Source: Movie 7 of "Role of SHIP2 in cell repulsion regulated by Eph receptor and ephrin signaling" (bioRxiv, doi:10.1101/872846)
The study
The authors mix two human HEK293 cell lines, one stably overexpressing the receptor EphB2 and the other its membrane-bound partner ephrinB1. They use siRNA to test whether the phosphoinositide phosphatase SHIP2 matters for how the cells respond to contact with each other and arrange themselves in culture.

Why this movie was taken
It shows the condition in which SHIP2 is knocked down only in the ephrinB1 cells, filmed at high density at a late stage of the mixed culture, in a low power view. Companion movies show the mixture without knockdown and with knockdown in the EphB2 cells instead. EphB2 cells are green and SHIP2-knockdown ephrinB1 cells are magenta; these are cell tracker dyes (CMFDA and CMRA, the red recoloured magenta) that mark which line a cell belongs to, not a protein. Single panel, 50 frames. The methods give 3 min between images for filming cell responses, but do not say so for this movie specifically; no clock or scale bar is given.

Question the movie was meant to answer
How do the cells of each colour move, change shape and behave when they meet cells of the same or the other colour, and how are the two populations arranged over time?

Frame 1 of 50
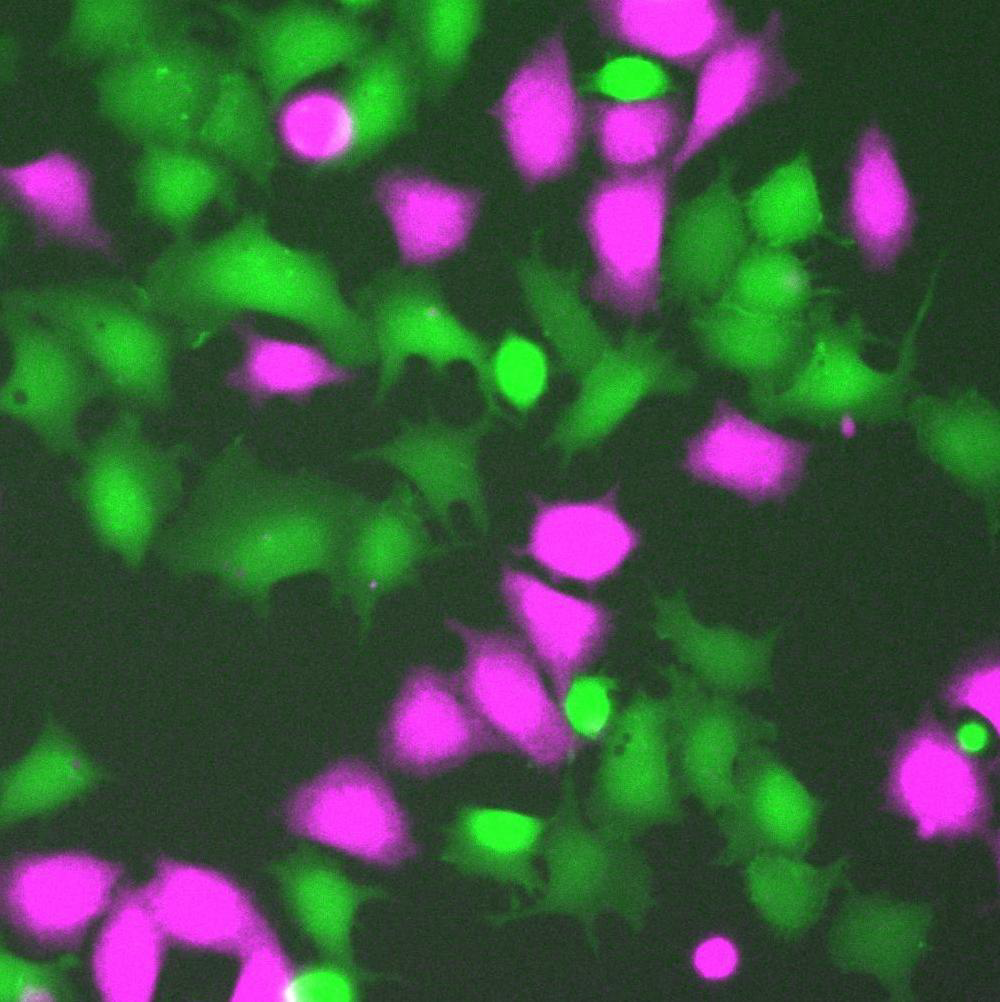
Two HEK293 lines share this culture: one carries the receptor EphB2, the other its membrane-bound ligand ephrinB1, so signalling between the lines requires touch. In other Eph/ephrin systems, clustered receptors signal forward through Rho-family GTPases to collapse protrusions and drive cells apart, while ephrinB signals back into its own cell; repeated repulsion can sort a mixture into like-with-like groups. SHIP2 removes the 5-phosphate from PI(3,4,5)P3, giving PI(3,4)P2, lipids that help control actin and membrane trafficking. Here only the ephrinB1 cells are depleted of it, testing whether the ligand-bearing partner needs SHIP2 for normal contact responses.

The populations are already partly segregated. EphB2 cells lie in loose, touching groups, thinly spread, with concave edges and tapering spikes that suggest retraction or pulling on attachments. Many ephrinB1 cells form short chains and clusters, more compact and with shorter processes, but several sit alone, including one enclosed by EphB2 cells with a cell-free gap around much of it. A few EphB2 cells are small and rounded, notably where they are wedged against ephrinB1 cells. This fits contact-triggered collapse, though mitosis or dying cells could look the same in a single frame. Bare substrate remains, so cells have room to withdraw.

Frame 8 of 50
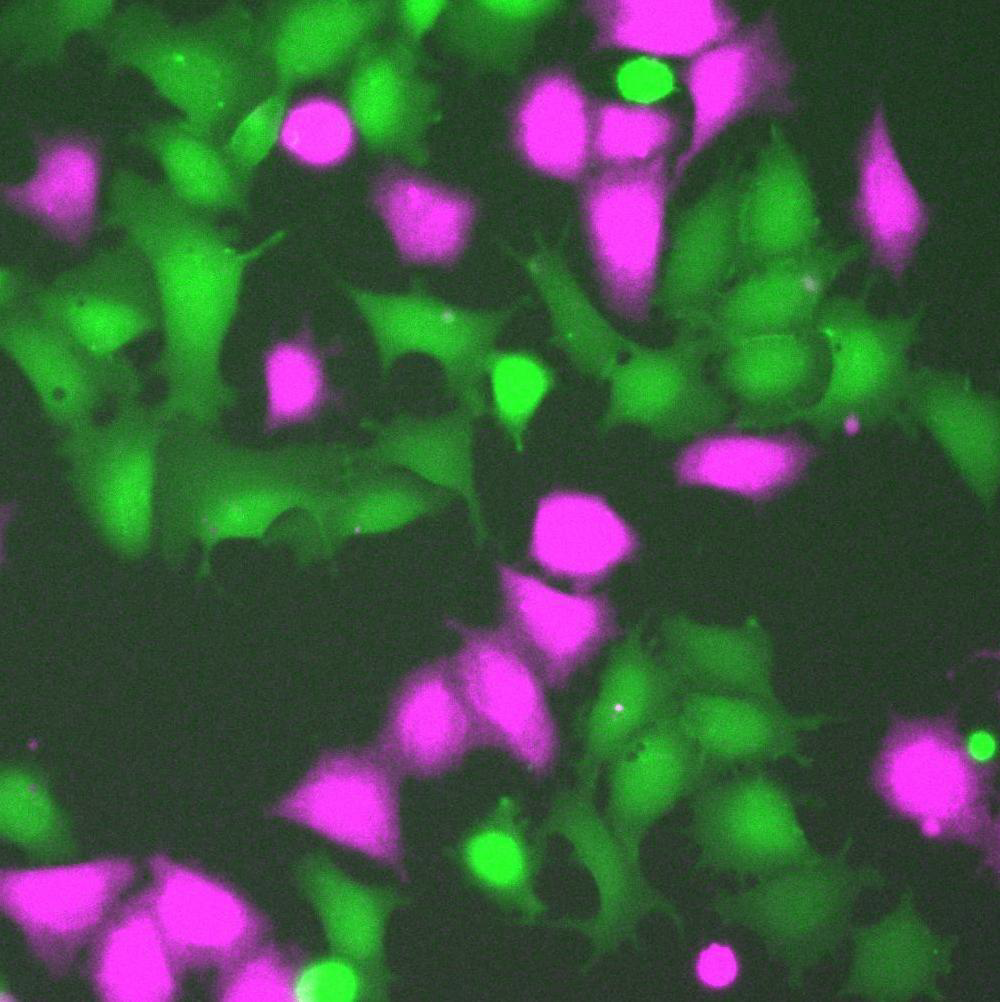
EphB2 cells are clearing space around ephrinB1 cells, and they do most of the moving. The large EphB2 cell lying along the enclosed ephrinB1 cell withdraws its near end early on, then swings away. The ephrinB1 cell also responds: it draws in its two pointed ends within about four frames and stays compact, almost in place, in a wider gap. The same EphB2 cell sends a broad-tipped protrusion into the space between two other ephrinB1 cells. The protrusion thins and is mostly pulled back by the end. This looks like contact repulsion, probably EphB2 forward signalling shifting actin from protrusion to contraction, though touch at the tip is not resolved.

The rounded EphB2 cell wedged against the ephrinB1 chain respreads without dividing, draws slightly off the chain and joins nearby EphB2 cells. It was therefore not dying or entering mitosis; it had either collapsed reversibly or was a newborn daughter still flattening. The EphB2 cell trapped among ephrinB1 cells stays round. The ephrinB1 chain holds together and barely moves, so SHIP2 loss in the ligand cells has not abolished EphB2-cell withdrawal.

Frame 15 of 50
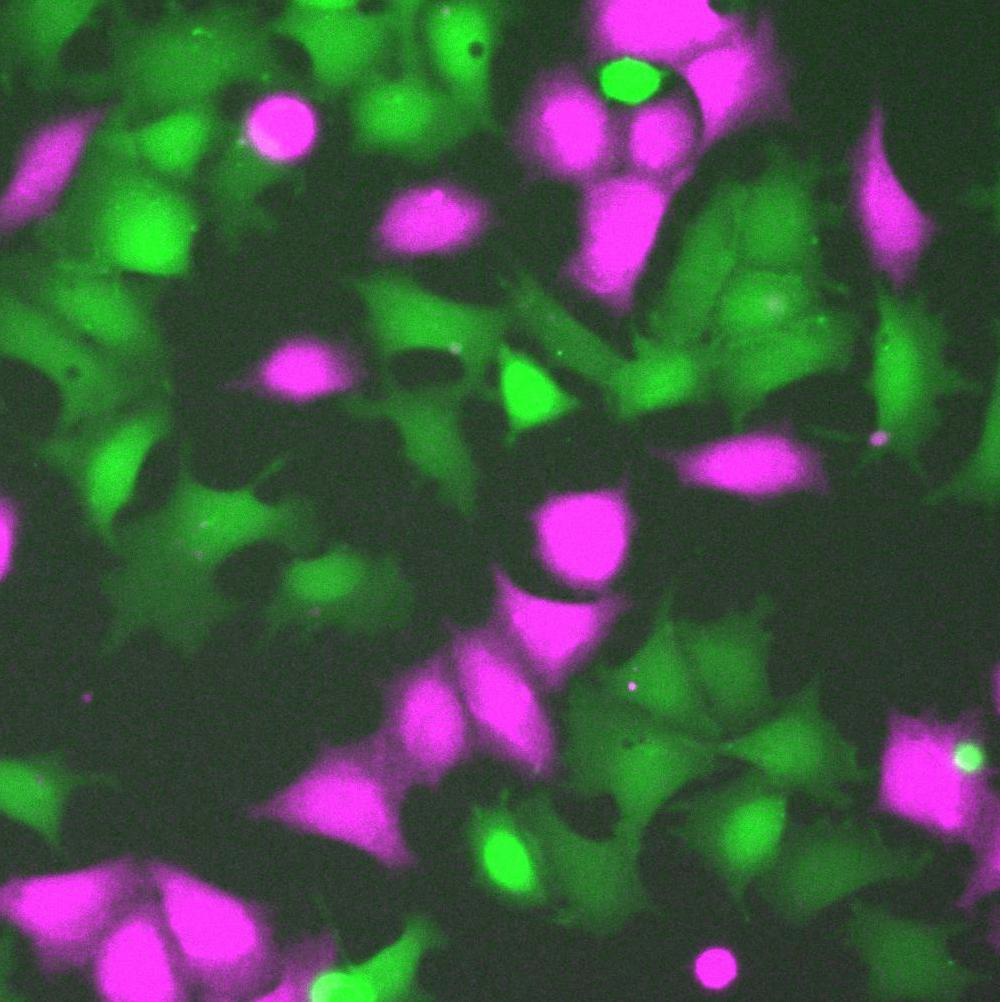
The ring of EphB2 cells around the enclosed ephrinB1 cell breaks open, and much of the opening comes from EphB2 cells letting go of each other. The tall EphB2 cell first thins where its lower end meets the EphB2 sheet, then detaches and pulls up into a compact body; its brighter dye fits a cell getting thicker. The sheet below splits and its cells spread into bare substrate. This looks like actomyosin-driven tail retraction. No ephrinB1 contact is visible at the retracting end, so heterotypic repulsion is not needed: ordinary migration would do, as would the weak EphB2–EphB2 repulsion measured in these lines, which depends partly on low endogenous ephrin [PMC5550979].

The ephrinB1 cell does not chase them. It turns, elongates and extends a thin process into the new space, so SHIP2-depleted cells can still protrude. Another EphB2 cell leaves its group and stretches up to a spindle-shaped ephrinB1 cell, with no withdrawal yet. The ephrinB1 chain stays cohesive while EphB2 cells spread close to its flank without entering it.

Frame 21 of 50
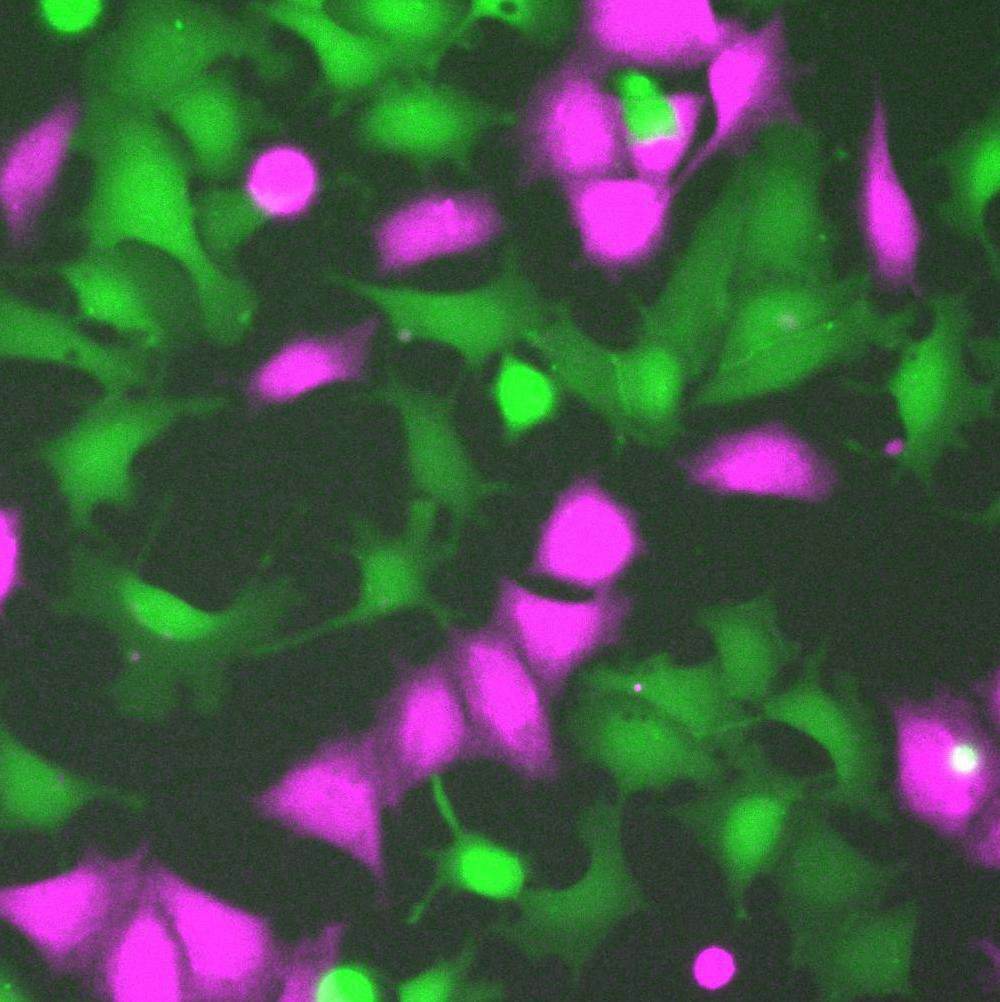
EphB2 cells are still protruding toward ephrinB1 cells, so past repulsion has not silenced their actin machinery. The compact EphB2 cell below the ephrinB1 chain first puts out short knobs, then slender processes, one of which now reaches the chain. Another sends a broad lamella toward the isolated ephrinB1 cell, which loses its facing tail and extends on its opposite side. That could be a response to the approach, though no touch is visible.

The EphB2 cell trapped among ephrinB1 cells stays round for most of the interval, then abruptly pushes a lobe over its neighbour. Release of squeezed cortex as a bleb, or early respreading, could produce this.

The cell-free space grows as an EphB2 cell pulls back, leaving thin fibres probably still anchored to the substrate, and its former neighbour crawls away trailing a long tail. With no ephrinB1 cell touching the retracting edge, ordinary migration or weak EphB2–EphB2 repulsion fits best; nothing here separates the two. The EphB2 cell under the spindle-shaped ephrinB1 cell has shifted sideways, a mild separation without collapse.

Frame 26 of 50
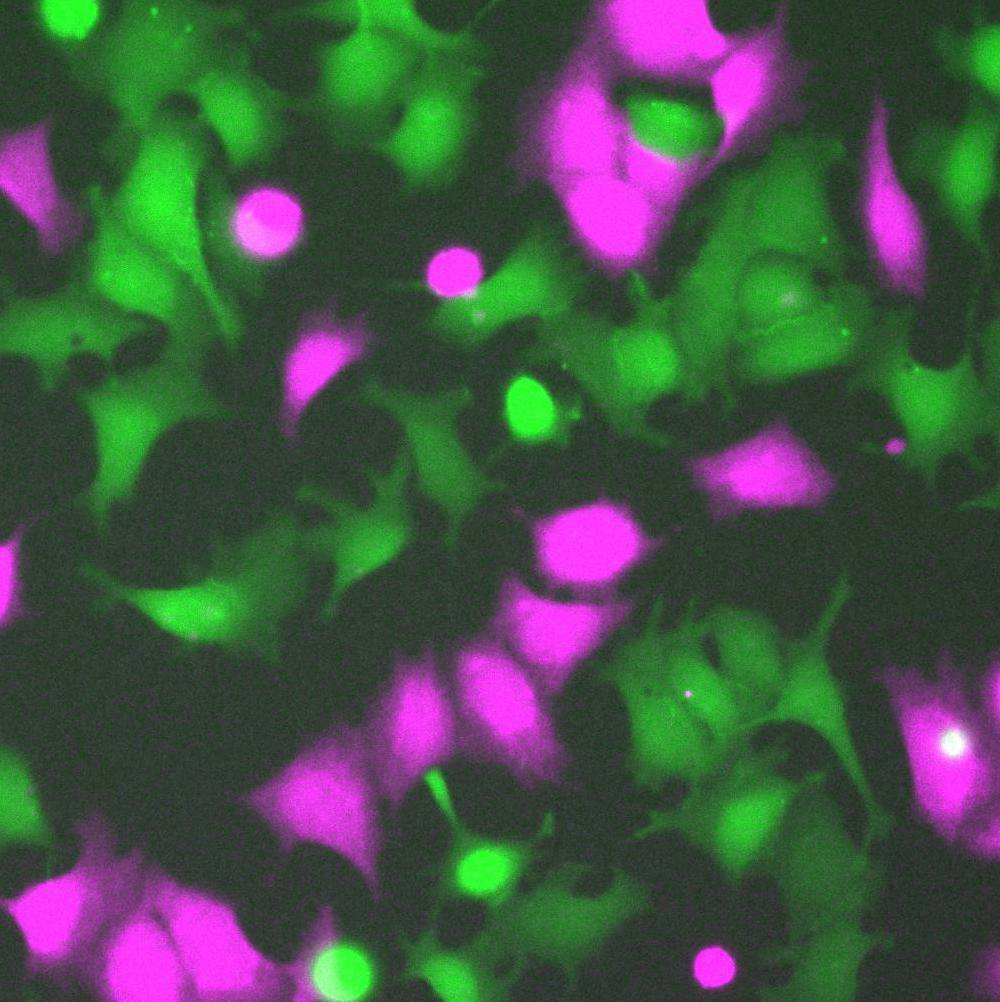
The boundary beside the ephrinB1 chain sharpens: the EphB2 group along its flank pulls its near edge back, leaving short spikes and a wider gap, while its cells pack together. The chain hardly shifts, so EphB2 cells again do the withdrawing, probably through contractile forward signalling. Yet contact need not end at once: the compact EphB2 cell keeps its process against the chain throughout, its tip thickening rather than collapsing.

An isolated ephrinB1 cell holds its spread shape, then rapidly contracts into a smooth ball beside an EphB2 cell that is shortening its own tapered end. Mitotic rounding is a strong possibility; repulsive collapse or death cannot be excluded without seeing division or respreading.

The trapped EphB2 cell merges its lobe into a broad oval among ephrinB1 cells, favouring respreading over a transient bleb. The formerly enclosed ephrinB1 cell turns and extends a new tip into open space.

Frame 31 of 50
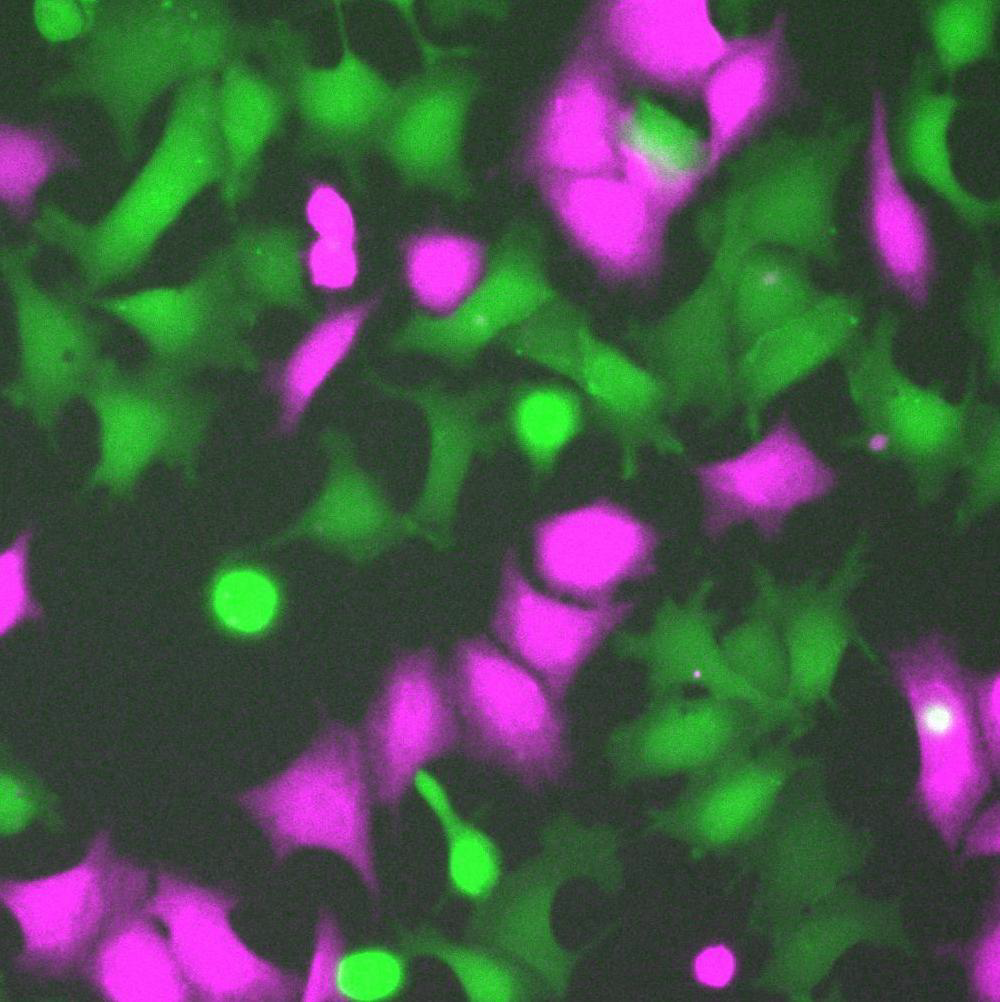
Cell division accounts for some of the rounding here. The larger rounded ephrinB1 cell, a sphere since the first frame, elongates, blebs along its surface and pinches into two joined lobes, as in anaphase and cytokinesis, so its rounding need not be a repulsive response and SHIP2 depletion has not stopped it cleaving. As it does so, it shifts off the flat EphB2 cell it overlapped, which re-forms beside it. The smaller ephrinB1 ball instead respreads within a few frames without dividing, still against an EphB2 cell. That brief collapse was not mitosis, and contact with EphB2 cells is one plausible trigger, so depleted cells may still collapse at times.

Far from any ephrinB1 cell, a spread EphB2 cell touches an EphB2 neighbour, then draws in its processes within a few frames and becomes a sphere. This is probably mitotic entry, though death is possible; rounding alone is therefore weak evidence for Eph signalling.

By contrast, the EphB2 cell tethered to the ephrinB1 chain loses its side processes and shortens toward its thickened contact, suggesting adhesion or delayed release under tension. The chain barely moves, while the EphB2 group that had drawn back pushes a process toward its upper cells again. The trapped EphB2 cell spreads thinly over an ephrinB1 neighbour, so unlike cells overlap without collapse.

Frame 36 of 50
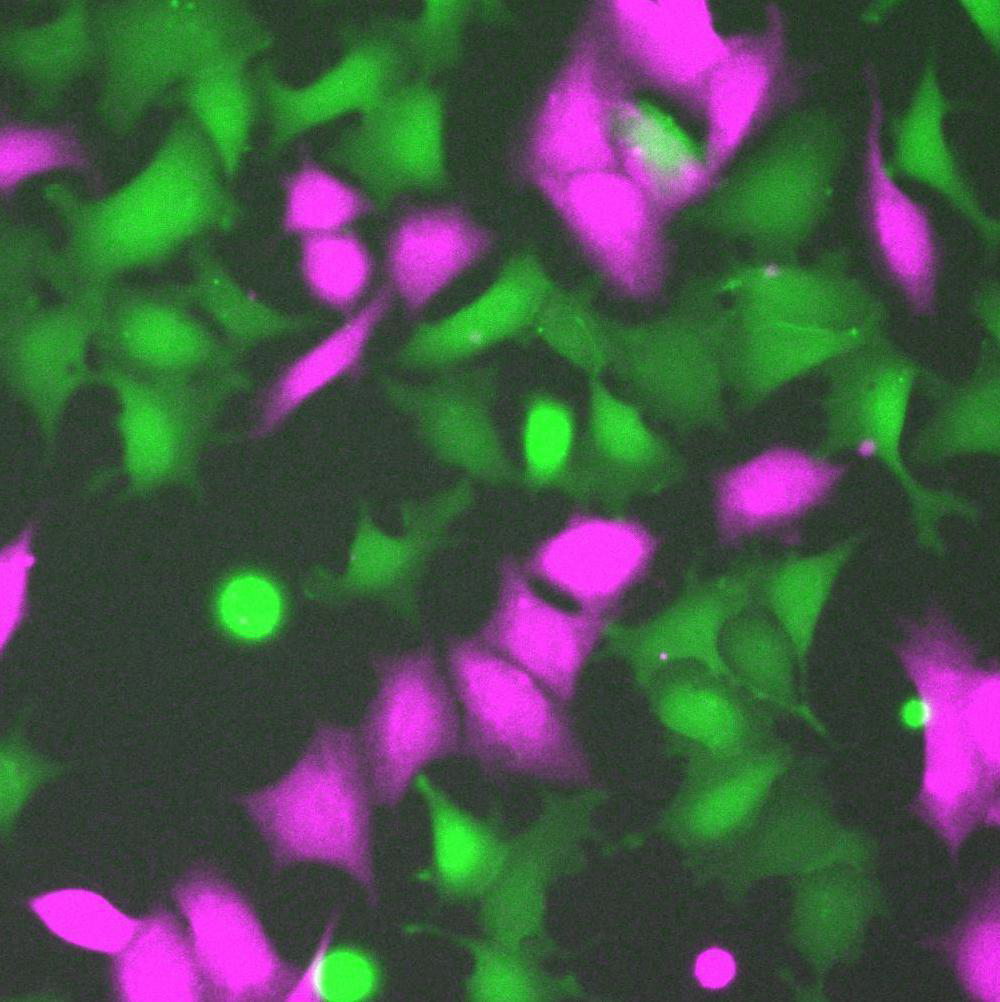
Division and respreading are building a small ephrinB1 group. The cleaving ephrinB1 cell separates into two lobes, and by the end the upper daughter flattens and grows corners while the lower stays rounder beside it. The nearby ephrinB1 cell that had balled up keeps spreading, and the spindle-shaped one extends its tip up to them. SHIP2-depleted cells can therefore finish cleavage and re-protrude, and like cells gather partly through birth and attraction or adhesion, not only repulsion. The EphB2 cell beneath narrows and draws its edge back, opening a gap.

Mixed contacts can persist for several frames. The EphB2 cell tethered to the ephrinB1 chain spreads into a triangle behind its process, keeping a narrow tip at the chain. On the other flank, an EphB2 process abuts the second ephrinB1 cell from about frame 32 onward without collapsing, and a gap starts to open between that cell and the top one. The trapped EphB2 cell now lies over its ephrinB1 neighbour for most of its area.

Two EphB2 neighbours touch and then part without ephrinB1 contact, one moving up to its group, as in ordinary migration or weak repulsion between EphB2 cells. The isolated EphB2 sphere has not divided, leaving mitosis or death unresolved.

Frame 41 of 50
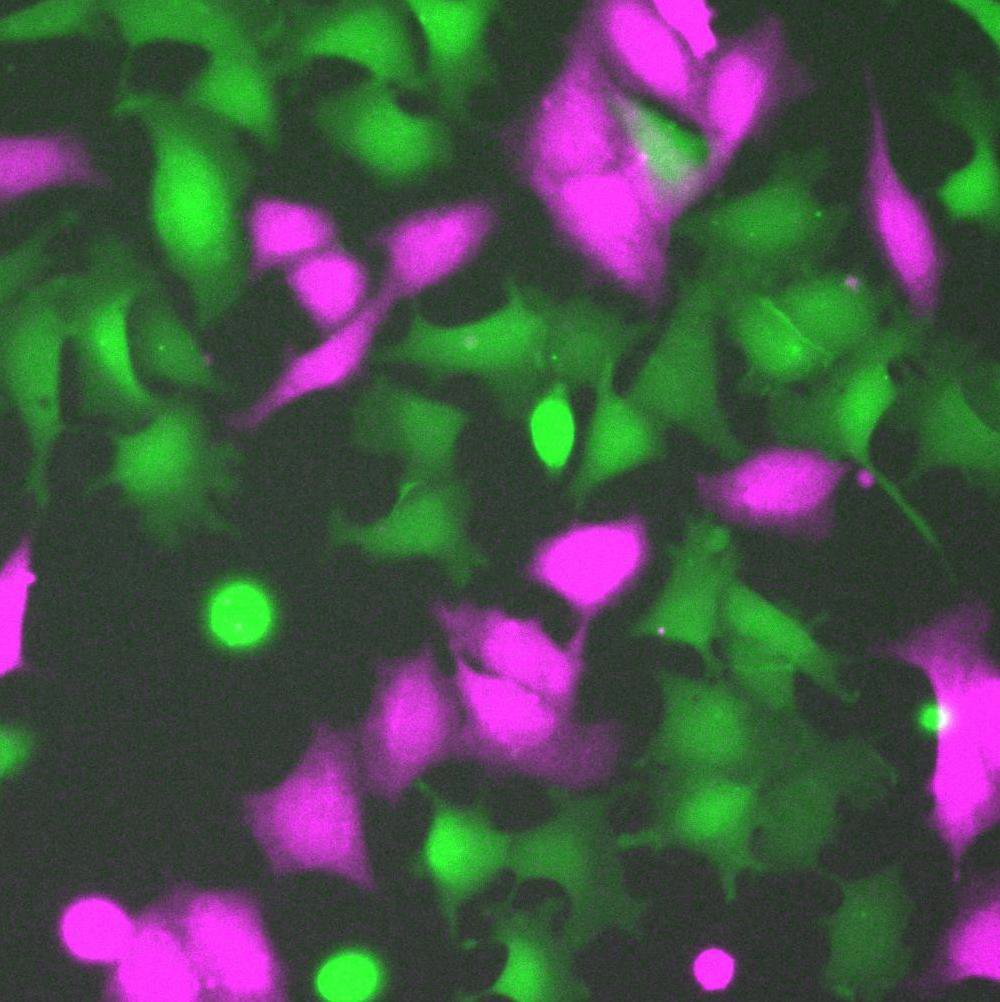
Most separation still comes from EphB2 cells, but SHIP2-depleted ephrinB1 cells also retract. Beside the slender ephrinB1 cell, an EphB2 cell pulls in its long ends, compacts and moves away while its partner stays put, fitting contractile EphB2 forward signalling. In the small ephrinB1 group, the upper daughter extends a thin process toward nearby EphB2 cells; its tip swells into a bead and is gone by the end. This is probably local collapse, though touch is not resolved and a failed exploratory process would look similar. The four ephrinB1 cells stay joined as the gap around them widens on the side where EphB2 cells draw back.

Like cells also rearrange. The wandering EphB2 cell sweeps its lamella round and joins an EphB2 neighbour. The ephrinB1 chain nearly parts: its second cell sinks onto the third, leaving one strand to the top cell. An EphB2 process abuts this junction until frame 39 and is withdrawn by frame 40, so the second cell may be responding to it, or to tension within the chain. The third cell meanwhile spreads a thin lamella toward the EphB2 group, so the chain is not simply contracting. Elsewhere, a lemon-shaped ephrinB1 cell rounds up against its own kind, probably entering mitosis.

